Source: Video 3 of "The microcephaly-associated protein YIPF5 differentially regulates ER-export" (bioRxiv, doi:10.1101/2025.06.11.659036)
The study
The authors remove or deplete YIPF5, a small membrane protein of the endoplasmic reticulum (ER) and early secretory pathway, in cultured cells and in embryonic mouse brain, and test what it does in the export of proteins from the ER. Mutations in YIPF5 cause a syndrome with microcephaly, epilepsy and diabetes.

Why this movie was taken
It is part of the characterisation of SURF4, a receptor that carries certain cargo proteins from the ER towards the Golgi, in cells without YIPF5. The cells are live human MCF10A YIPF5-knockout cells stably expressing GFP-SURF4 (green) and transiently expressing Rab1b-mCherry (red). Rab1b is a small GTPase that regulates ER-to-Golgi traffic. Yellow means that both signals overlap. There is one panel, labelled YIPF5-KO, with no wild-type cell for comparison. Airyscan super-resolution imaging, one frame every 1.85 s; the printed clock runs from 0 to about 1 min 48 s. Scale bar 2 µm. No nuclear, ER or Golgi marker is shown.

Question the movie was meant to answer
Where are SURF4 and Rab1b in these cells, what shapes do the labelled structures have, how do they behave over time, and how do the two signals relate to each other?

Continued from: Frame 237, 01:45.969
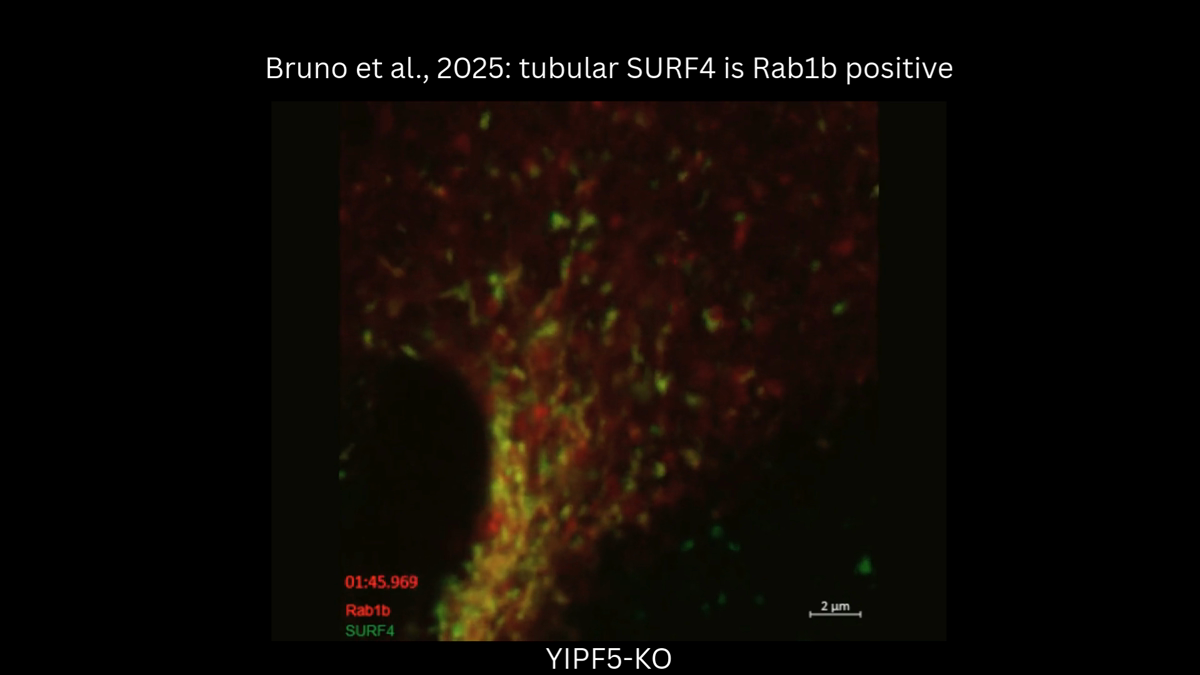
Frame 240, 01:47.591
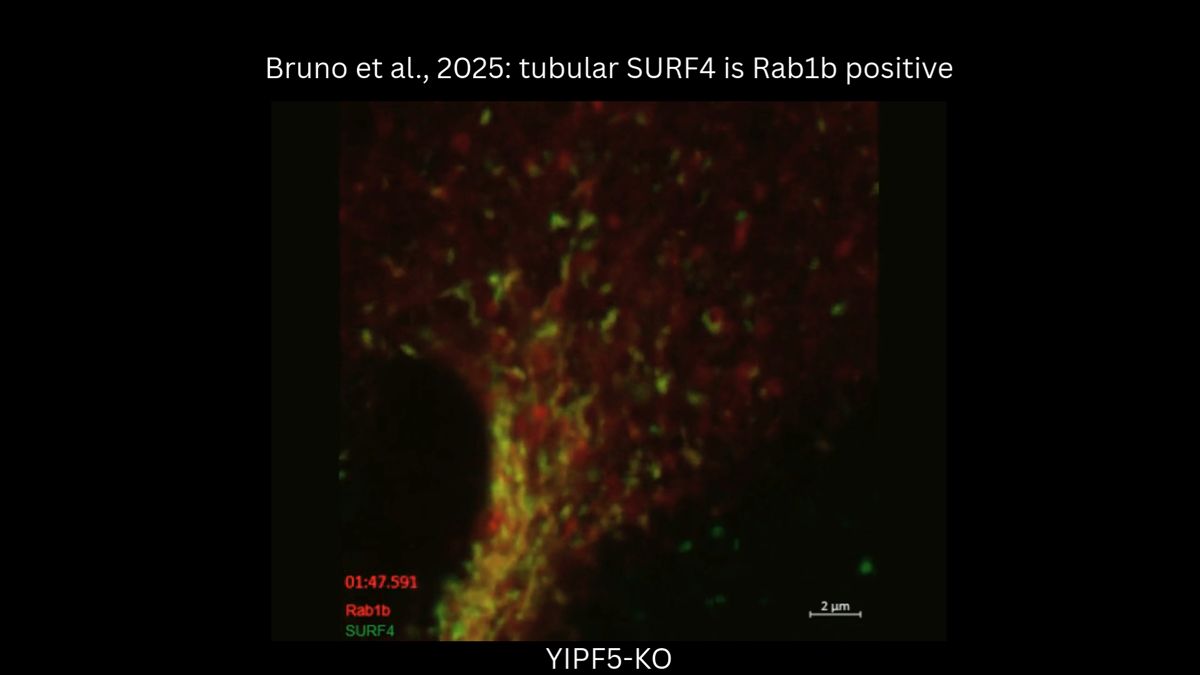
The SURF4 and Rab1b membranes mostly hold their arrangement over these last 1.6 s, so several of the partnerships formed earlier outlast the quick contacts. In the peripheral pair, the SURF4 crescent opens a little wider around its core. SURF4 stays confined to the crescent, whereas Rab1b is about equally strong in crescent and core. This argues against complete mixing of SURF4 but not against a shared membrane: a curled tubule in which SURF4 is held to one part, or two closely tethered membranes that both carry Rab1b, fits.

The inner SURF4 strand remains continuous with its Rab1b-rich line, while the two anchored bodies stay put. Faint SURF4 still lies in the gap at its outer end, so complete scission is less certain than I suggested. The Rab1b rod also keeps its SURF4 punctum at one end.

Overall, SURF4 occupies anchored bodies and changeable tubules, nearly all with some Rab1b, but the two proteins are unevenly shared. Cargo flow and the effect of YIPF5 loss remain untested here.

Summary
In the early secretory pathway, cargo leaves the ER at exit sites and travels through intermediate carriers to the Golgi. SURF4 loads selected cargo, and Rab1b recruits tethers and coat-regulating factors, as known from other work. In this YIPF5-knockout cell, both proteins concentrate throughout in a juxtanuclear band, probably Golgi and intermediate compartment. Farther out, SURF4 occupies nearly stationary bodies that extend, retract and shed tubules within seconds. They are probably exit sites or adjoining intermediate compartment: in the authors' companion movie of knockout cells, about 60–70% of bright SURF4 spots lie within about half a micrometre of the exit-site protein Sec24C, against about 11% expected by chance.

A process about 2 µm long loses its middle by 3 s and leaves a Rab1b-rich tip behind; another body sheds an arm at about 15 s. Neighbouring membranes touch and part around 45–52 s and 70–72 s. At 68 s a long-stationary SURF4 body leaves its site and is drawn into a tubule about 1.5 µm long. A SURF4 strand about 3 µm long assembles by 65 s, contacts an anchored body most fully at 86–89 s and largely separates by 102 s, while staying aligned with a Rab1b-rich line toward the band. A Rab1b-rich rod moves inward, then outward, between 77 and 90 s. Motors on microtubules probably drive these movements, but neither is labelled.

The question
The movie answers this partly. Location, shape and motion are clear: both proteins share the juxtanuclear band (0 s onward), and SURF4 also forms peripheral puncta, rods and changeable tubules (25, 65 and 92 s). Rab1b is raised on nearly all peripheral SURF4 bodies and many tubules, well above chance, in line with the authors' on-screen label. Sharing is uneven, because roughly a quarter to a third of Rab1b bodies have little SURF4, and the two can favour adjoining segments (92 s). Continuity, scission and fusion remain uncertain in one focal plane. By the printed clock, new images come every 0.54 s; if the legend's 1.85 s were right, all speeds would be about 3.4 times lower. Membrane identity, cargo flow and any effect of YIPF5 loss cannot be judged here without markers, cargo or wild-type cells.

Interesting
First, SURF4 tubules part from stable bodies (3, 15 and 102 s), and SURF4 and Rab1b often favour different segments of apparently one tubule (38 and 92–108 s). SURF4 may be retained near the body while Rab1b marks the extension. Confidence is moderate; aligned carriers, or a delay between channels if they were recorded in turn, could mimic this. Simultaneous volume imaging with a luminal SURF4 cargo, plus correlative electron microscopy, would test continuity.

Second, Rab1b-rich rods with little SURF4 move fast: one runs both ways on nearly one path at about 0.8 µm/s (77–90 s), and another slides outward and stops against a SURF4 punctum (98 s). They may be carriers for other cargo, or Rab1b on other membranes through overexpression. The motion is fairly secure; the identity is not. Endogenously tagged Rab1b with ERGIC-53, COPI and microtubule markers, plus dynein inhibition, would help.

Third, two SURF4 bodies join at 78 s, part at 84 s and rejoin at 97–99 s as a crescent around a Rab1b-rich body, after which Rab1b evens out between crescent and core. This may be tethering, fusion or a curled tubule, but confidence is low from one example. Volume imaging, and photobleaching one partner to look for exchange, could distinguish tethered from continuous membranes.

